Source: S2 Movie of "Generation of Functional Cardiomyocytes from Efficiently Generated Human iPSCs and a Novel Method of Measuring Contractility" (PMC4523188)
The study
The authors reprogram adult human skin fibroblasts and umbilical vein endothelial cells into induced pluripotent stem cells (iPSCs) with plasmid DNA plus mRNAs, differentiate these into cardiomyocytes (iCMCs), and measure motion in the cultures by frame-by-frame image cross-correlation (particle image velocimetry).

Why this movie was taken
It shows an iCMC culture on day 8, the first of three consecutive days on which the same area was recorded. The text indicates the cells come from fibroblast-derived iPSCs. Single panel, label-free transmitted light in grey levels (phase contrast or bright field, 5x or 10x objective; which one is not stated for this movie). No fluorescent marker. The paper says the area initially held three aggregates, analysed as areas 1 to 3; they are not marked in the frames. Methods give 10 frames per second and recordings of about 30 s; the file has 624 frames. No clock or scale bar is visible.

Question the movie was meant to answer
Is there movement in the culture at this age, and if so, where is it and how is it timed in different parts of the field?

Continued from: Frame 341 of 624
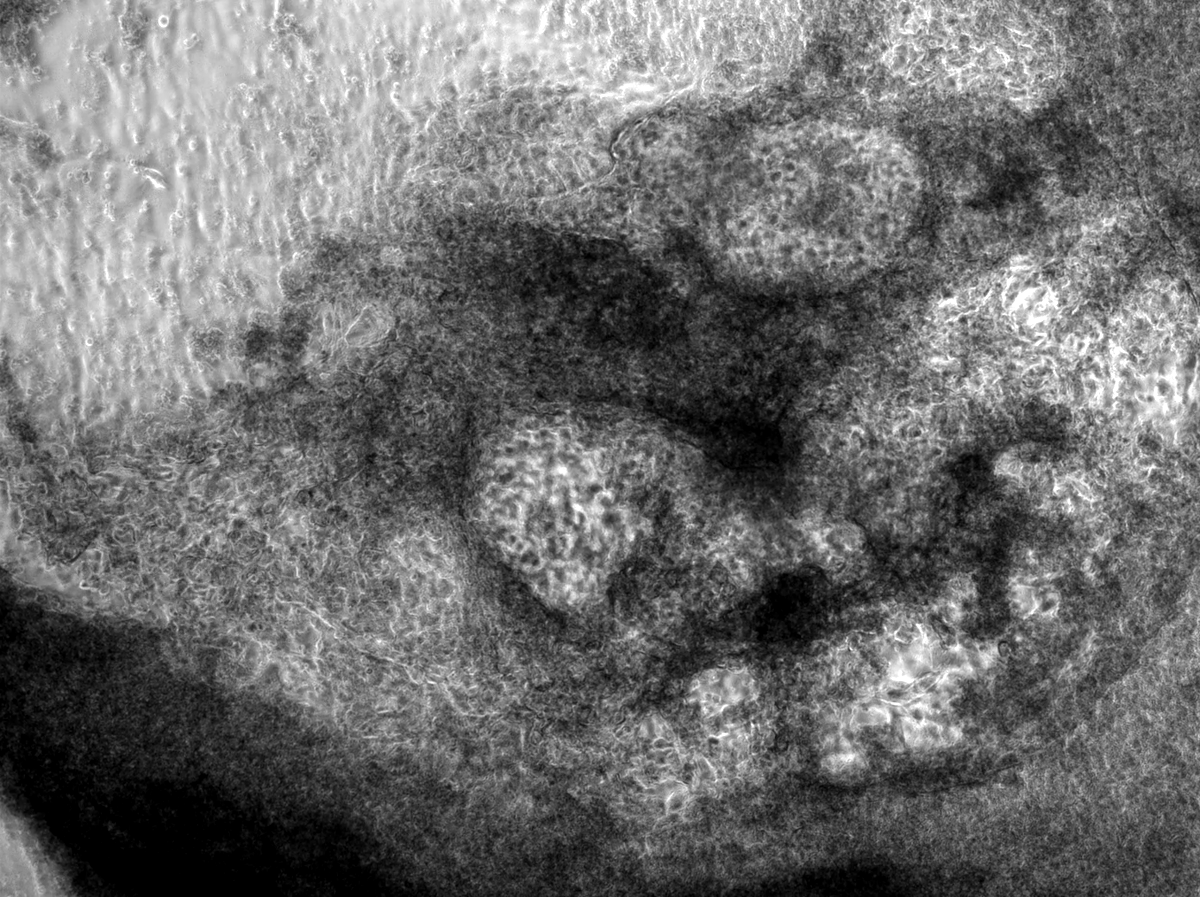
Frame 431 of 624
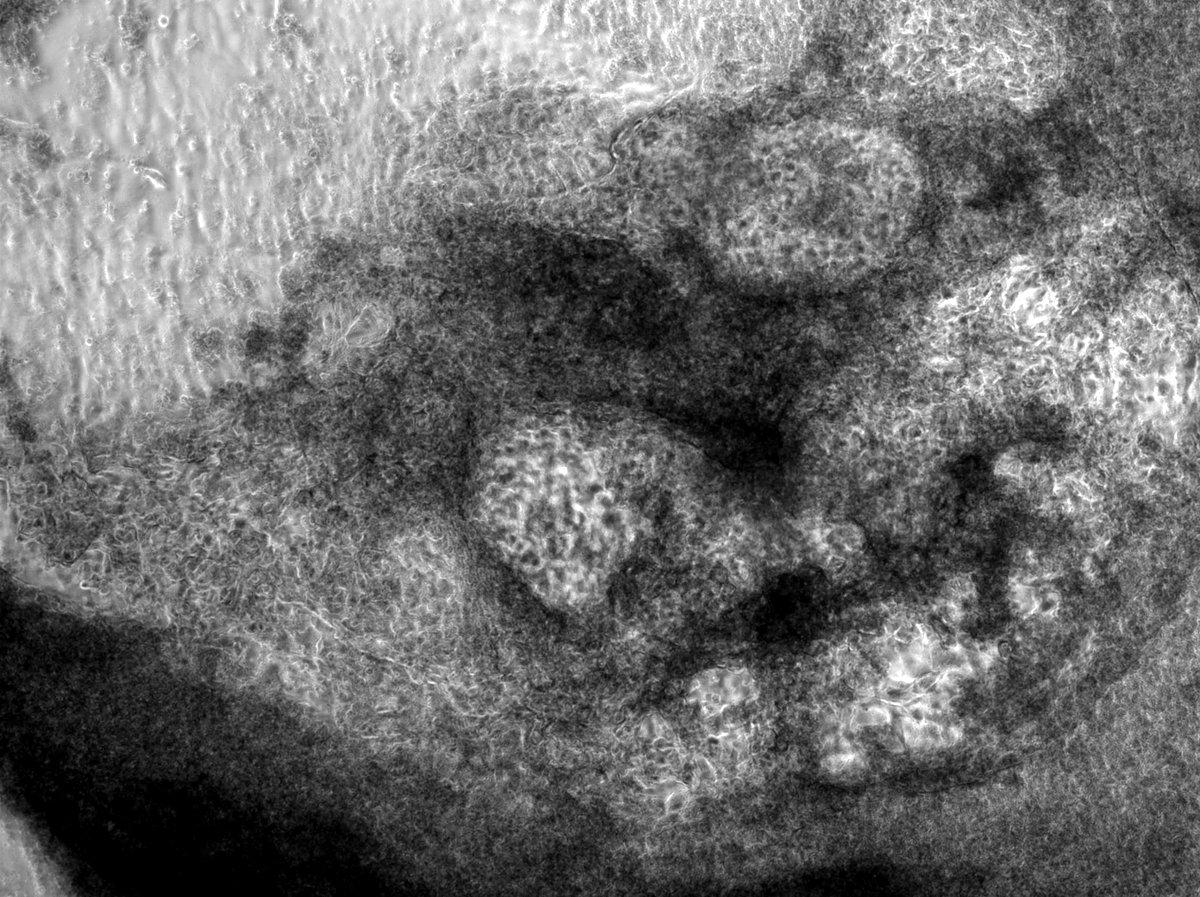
The territory between the central clump and the bright islands has resumed beating, and here it follows the sheet side. As the interval opens, the sheet-side tissue and the oval clump are already displaced by a twitch that began about 0.15 s earlier; the oval clump relaxes within the next 0.1 to 0.2 s. The second territory then contracts from rest, about 0.2 s behind the sheet side. The strands beside the central clump and the neighbouring islands rearrange within about 0.1 s, the small round structure loses its clear outline, and the bright islands near the oval clump move last.

The lag is the one seen when the second territory followed near the start of the recording, which fits an impulse crossing a slow, weakly coupled bridge. The tissue eases back over roughly half a second and all of it is nearly still at the end, so relaxation is slow but complete before the next excitation: calcium removal and elastic recoil apparently finish in time.

The thin sheet does not move. The resting layout matches that of 4.5 s ago, so repeated beats still leave no visible lasting deformation.

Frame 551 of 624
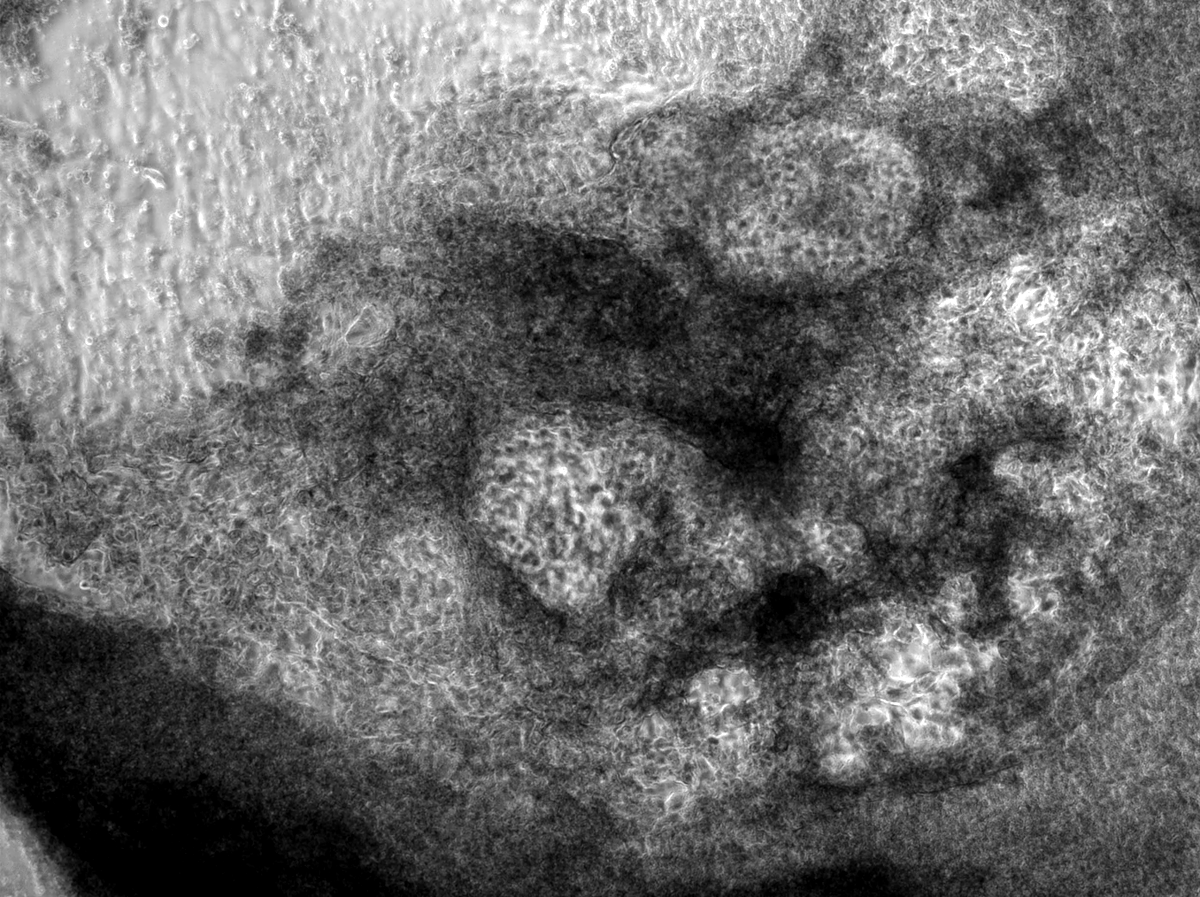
Both territories now contract together, after an early movement in the bright islands. The islands had not fully relaxed from their previous beat when, over about 0.2 to 0.3 s, they begin to move again while the sheet side and oval clump are still at rest. The movement spreads inward to the small round structure. Then, within about 0.1 s, the tissue beside the central clump, the sheet side and the oval clump all shift by their usual full amount. The round structure loses its outline, and most of the pattern returns over roughly half a second.

This reverses the order seen when the impulse crossed from the sheet side. A spontaneous discharge in the island tissue, or an impulse circling back through it, could have started the beat there. Near-simultaneous firing of the rest is faster than the usual 0.2 s crossing, so the sheet side may have been due to fire anyway. An after-contraction driven by calcium left from the prolonged previous beat would also start this way.

The layout has barely changed in six seconds apart from slight incomplete recovery, with no sustained contracture. The thin sheet stays still.

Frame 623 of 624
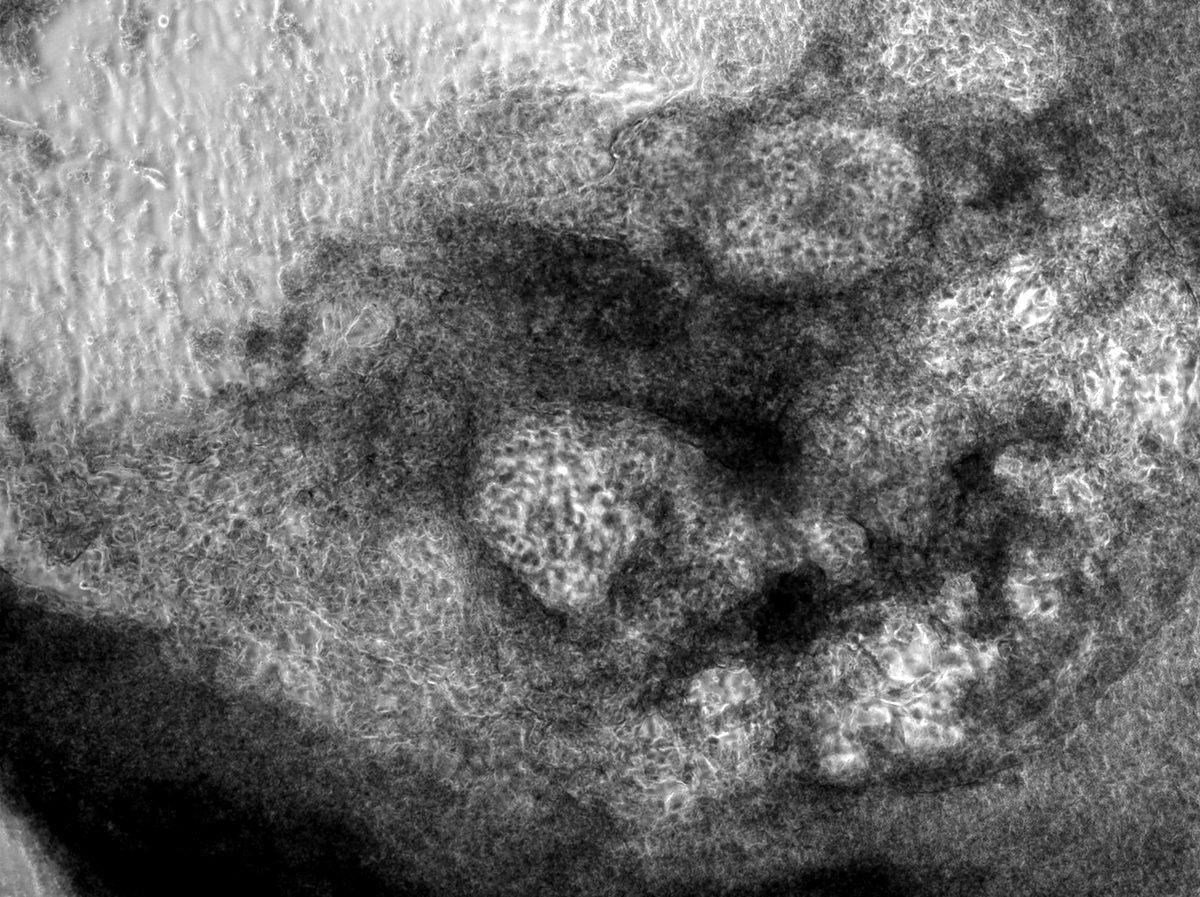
The recording ends on another sheet-island-sheet sequence. The sheet-side tissue and oval clump are at the height of a twitch as the interval opens. About 0.3 s after that twitch began, the tissue between the central clump and the bright islands contracts: the small round structure loses its outline and the dark bridges and islands shift. About 0.3 s later the sheet side and oval clump contract again, 0.6 s after their previous beat. The round structure's edge is clear at the end, although the sheet-side tissue and the islands near the oval clump have not quite settled, so incomplete recovery explains such small differences better than lasting remodelling. The thin sheet stays still.

This order has accompanied every closely paired sheet-side beat in the recording, so the second territory probably re-excites the first when the impulse reaches it late enough for the first to have recovered. The two territories are therefore coupled, though weakly: impulses cross with a delay, sometimes fail, and probably sometimes return. The island side also appears able to start beats itself. Voltage imaging would be needed to show the path. The repeated recovery implies that excitation and calcium removal remain functional, although neither is visible here.

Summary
This day-8 culture contains spontaneously working cardiac muscle in two territories that touch along a sharp border. Pacemaker activity, calcium entry and gap-junction spread probably drive it, although none is visible here. The sheet-side territory runs from the dense tissue beside the thin sheet through the dark tissue to the oval clump and nearby islands. It twitches 31 times in 31 s, first about 0.4 s in (near frame 9). The second territory, from below the central clump through the small round structure to the bright islands, contracts 20 times, first about 3.8 s in (near frame 76). The central clump is moved by both.

Sheet-side beats are near 1 s apart at first; from about 11 s the intervals vary from roughly 0.5 to 1.8 s. The tissue returns to the same layout between beats, so calcium removal and elastic recoil appear to keep up. The far sheet does not move.

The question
There is movement: this movie answers that clearly. Timing is answered well in order, though only to about 0.1 s. In the sheet-side territory, movement starts beside the sheet and reaches the oval clump within about 0.1 s. When the second territory follows from rest, it usually starts about 0.2 s later and takes about 0.2 s more to cross to the bright islands. It often fails to follow: four of the first five sheet-side beats, and three in a row near frames 282, 304 and 333. Elsewhere its lag shrinks to zero or it leads slightly (near frames 188 and 538). Intermittent conduction and some independent pacing therefore both fit better than either alone. I cannot assign these territories to the authors' areas 1–3.

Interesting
1. All four closely paired sheet-side beats (near frames 212/222, 239/250, 384/393 and 602/614) contain a second-territory beat between them, starting 0.3 s or more after the first. When the lag was shorter, no early beat followed. This fits an echo: a late impulse returns once the sheet side has recovered. Re-entrant waves arise spontaneously in rings of iPSC-derived cardiomyocytes (PMC7070090). Confidence is moderate, since only motion is seen. Voltage imaging, or cutting the border, would test it.

2. Twice (near frames 259–265 and 531–537) the bright islands contract again before the rest of the field, which then fires almost together. Re-entry, an ectopic focus or an after-contraction from retained calcium could explain it. Confidence in the order is good, in the cause low. Calcium imaging with and without ryanodine-receptor block would help.

3. Second-territory contractions lengthen from beat to beat. Beside the round structure, time above half-height grows from about 0.3 to 0.6 s by frame 249, is 0.3 s again after a pause of nearly 5 s, then lengthens to about 0.5 s. Single sheet-side twitches stay near 0.35–0.4 s. Accumulating calcium or slower removal at repeated beating could do this, though neighbours pulling on each other may contribute. Calcium decay measured under controlled pacing would separate these.

